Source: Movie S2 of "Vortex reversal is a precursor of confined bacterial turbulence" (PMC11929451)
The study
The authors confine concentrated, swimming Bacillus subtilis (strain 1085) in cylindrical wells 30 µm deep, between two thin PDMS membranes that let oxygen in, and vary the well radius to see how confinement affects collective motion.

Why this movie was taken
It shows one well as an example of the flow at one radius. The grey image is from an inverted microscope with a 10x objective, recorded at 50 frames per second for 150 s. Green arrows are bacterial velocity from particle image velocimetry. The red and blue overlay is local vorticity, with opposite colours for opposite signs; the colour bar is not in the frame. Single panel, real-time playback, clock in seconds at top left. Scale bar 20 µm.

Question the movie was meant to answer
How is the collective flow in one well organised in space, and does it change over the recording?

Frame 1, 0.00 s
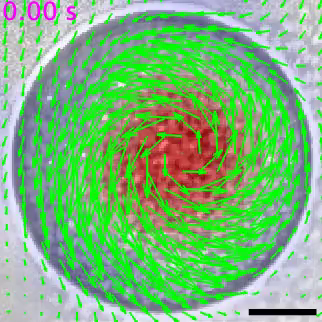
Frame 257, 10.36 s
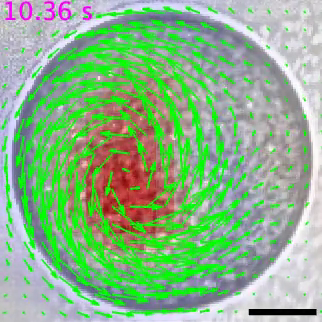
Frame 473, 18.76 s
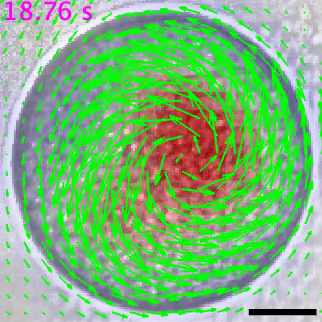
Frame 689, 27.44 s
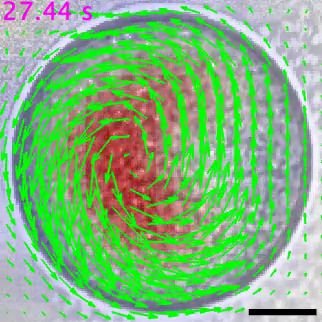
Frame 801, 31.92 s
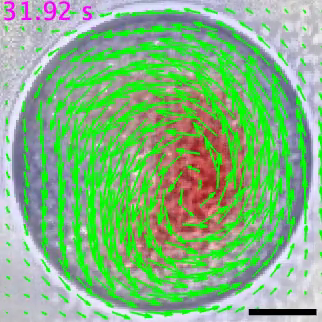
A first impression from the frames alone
The vortex core travels around the well in the cells' own direction, about 27 net turns in 150 s. Seen: the core is found on successive sides of the well, and about four in five steps are counterclockwise when it is clearly off-centre. The most regular orbit is 94.4-105.6 s, about 3.4 s per loop. A core wandering under noise would have no preferred direction. Inference: off-centring is an azimuthal mode that rotates with the circulation, carried by the swimmers or propagating as an active bending wave. The background mentions neither an orbit nor its direction.

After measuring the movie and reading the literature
Bacterial vortex core circles with its own spin
In small round wells of swimming bacteria, the off-centre eye of the whirlpool tends to drift around the well in the whirlpool's own direction (in about 179 of 205 clearly spinning wells, of both spin senses), in noisy bursts rather than as a regular orbit.

The first reader saw the core of a bacterial whirlpool turn up on successive sides of its well, mostly in counterclockwise order. That is real. Tracking the vorticity centroid through the 536 available frames gives about 31 net counterclockwise turns in 150 s; 0 of 2,000 surrogate tracks reached that. Moving the assumed centre lowers the count but never changes its sign. Spin trace and scale bar identify the well as the 44.6 um 'single stabilized vortex' of Fig. 1E. Full-rate tracking could not be run.

'Orbit' is too strong. Position is forgotten in about a second, the spectrum is broad though one-sided, and only three unbroken arcs exceed a full loop. The core is knocked off centre, carried part of the way round, and recentred.

The refutation test was whether clockwise wells also turn counterclockwise. Most do not. With optical flow on the raw whole-field movie, about 134 of 152 clockwise wells and 45 of 53 counterclockwise wells turn with their own spin, about 179 of 205. About 26 do not, and large counterclockwise wells are weaker (11 of 16 at 47-50 um). A synthetic steady vortex gives no coherent rotation, though its raw noise is as large as the real signal. In the 46.7 um reversing well the sense of rotation reverses with the spin, on 61-68% of steps. Four-vortex and turbulent wells show no sustained orbit.

What is seen is the link between precession and the sense of circulation. The cause is untested. Advection is the simplest account: the source equations contain such couplings, and my linear calculation gives a damped off-centre mode turning with the flow. Several measurements speak against its simple form. In the main well the off-centre rate falls as spin rises (1.47 to 0.92 rad/s). It is no slower than the elliptical mode, while the model makes it slower. A cruder projection gave almost no precession, and the authors' simulation, in an invalid off-centre crop, showed the opposite sense. PIV smoothing and mixed radial modes could explain part of this; an active wave remains possible.

The paper averages this well into a centred profile and plots spin and mode energies, not phase or core position, in what I opened: Figs 1 and 2 and the appendix text. Figs 3, 4 and the appendix figures were read by caption only. Nine searches found no report in bacteria. Precession of an off-centre vortex is familiar in ordinary fluids, so this is a new case of a known kind: robust in direction, modest in novelty.

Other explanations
1. Unbiased wandering plus noise. Test: surrogates. 0 of 2,000 reached 31 turns. About 1%.

2. Fixed CCW bias (camera, drift, cell chirality). Test: clockwise wells. About 134 of 152 precess CW and the reversing well reverses. Excluded as main cause, about 2%. A small added chiral bias is not excluded.

3. Wrong centre, overlay or PIV artefact. Tests: centre shifts keep the sign; raw-image flow agrees; synthetic speckle in a steady centred vortex gives moments of inconsistent sign with correlation 0.04-0.20, against 0.3-0.4 in 21 real wells. Against me: raw moment amplitude in the synthetic case is as large as in real wells, so much of the whole-field moment is noise and only coherence and sign separate them; few synthetic runs (4 per setting). About 5%.

4. Self-sustained regular orbit. Against: memory about a second, broad spectrum, 3 unbroken full loops. About 5%.

5. Active bending or polarisation wave. For: m=1 at or above PIV core rotation, no slower than m=2, and not rising with spin. Against: PIV smoothing understates cell speed; m=2 and m=3 do follow spin. About 30%, not separable here.

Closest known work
Nearest opened: PMC11929451, the source. Same wells, azimuthal modes and advective coupling. Left as new: measured phase rotation of the off-centre mode, its link to the sign of circulation, and its rate.

PMC8112864 (opened by keyword): bacteria in circular microwells; only reference-list hits, nothing on core motion.
PMC8452819 (opened by keyword): simulated active microtubules in an optical trap; no match for precession, orbit or oscillation.
PMC6203773 (search result only): bacterial vortex lattice among pillars.
PMC5095218 (search result only): rotation oscillations of semen in an annulus; no core there.

Established knowledge, not opened: an off-centre vortex in a disc precesses with its own circulation in ordinary fluids; this is the known kind. Appendix ref. 7 (arXiv 2304.03306, confined polar active fluid) was not found by search and not read; it is the likeliest place for a theoretical precedent.

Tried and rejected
Projection of the published profile on the theory's m=1 eigenmode, wall at 65 um: nearly zero precession. This goes against advection as written. The wall lies 20 um beyond the real one and most roots were not found, so I give it little weight; the linear stability calculation replaces it.

The reversing-vortex simulation (sm06, folder other6): m=1 turned against the spin (-1.4 turns at positive core vorticity, +1.4 at negative), m=2 mostly with it. This goes against my reading, but the crop was off centre and the state is not a stabilised vortex. Invalid as run, not repeated.

Not run: full-rate tracking (only every 7th frame decoded); separate tracking of the zero-velocity point; a radius-resolved comparison beyond the coarse bins of; direct local cell speeds. The CW excess in the whole field (152 of 205) fits the leak-related bias in the appendix.

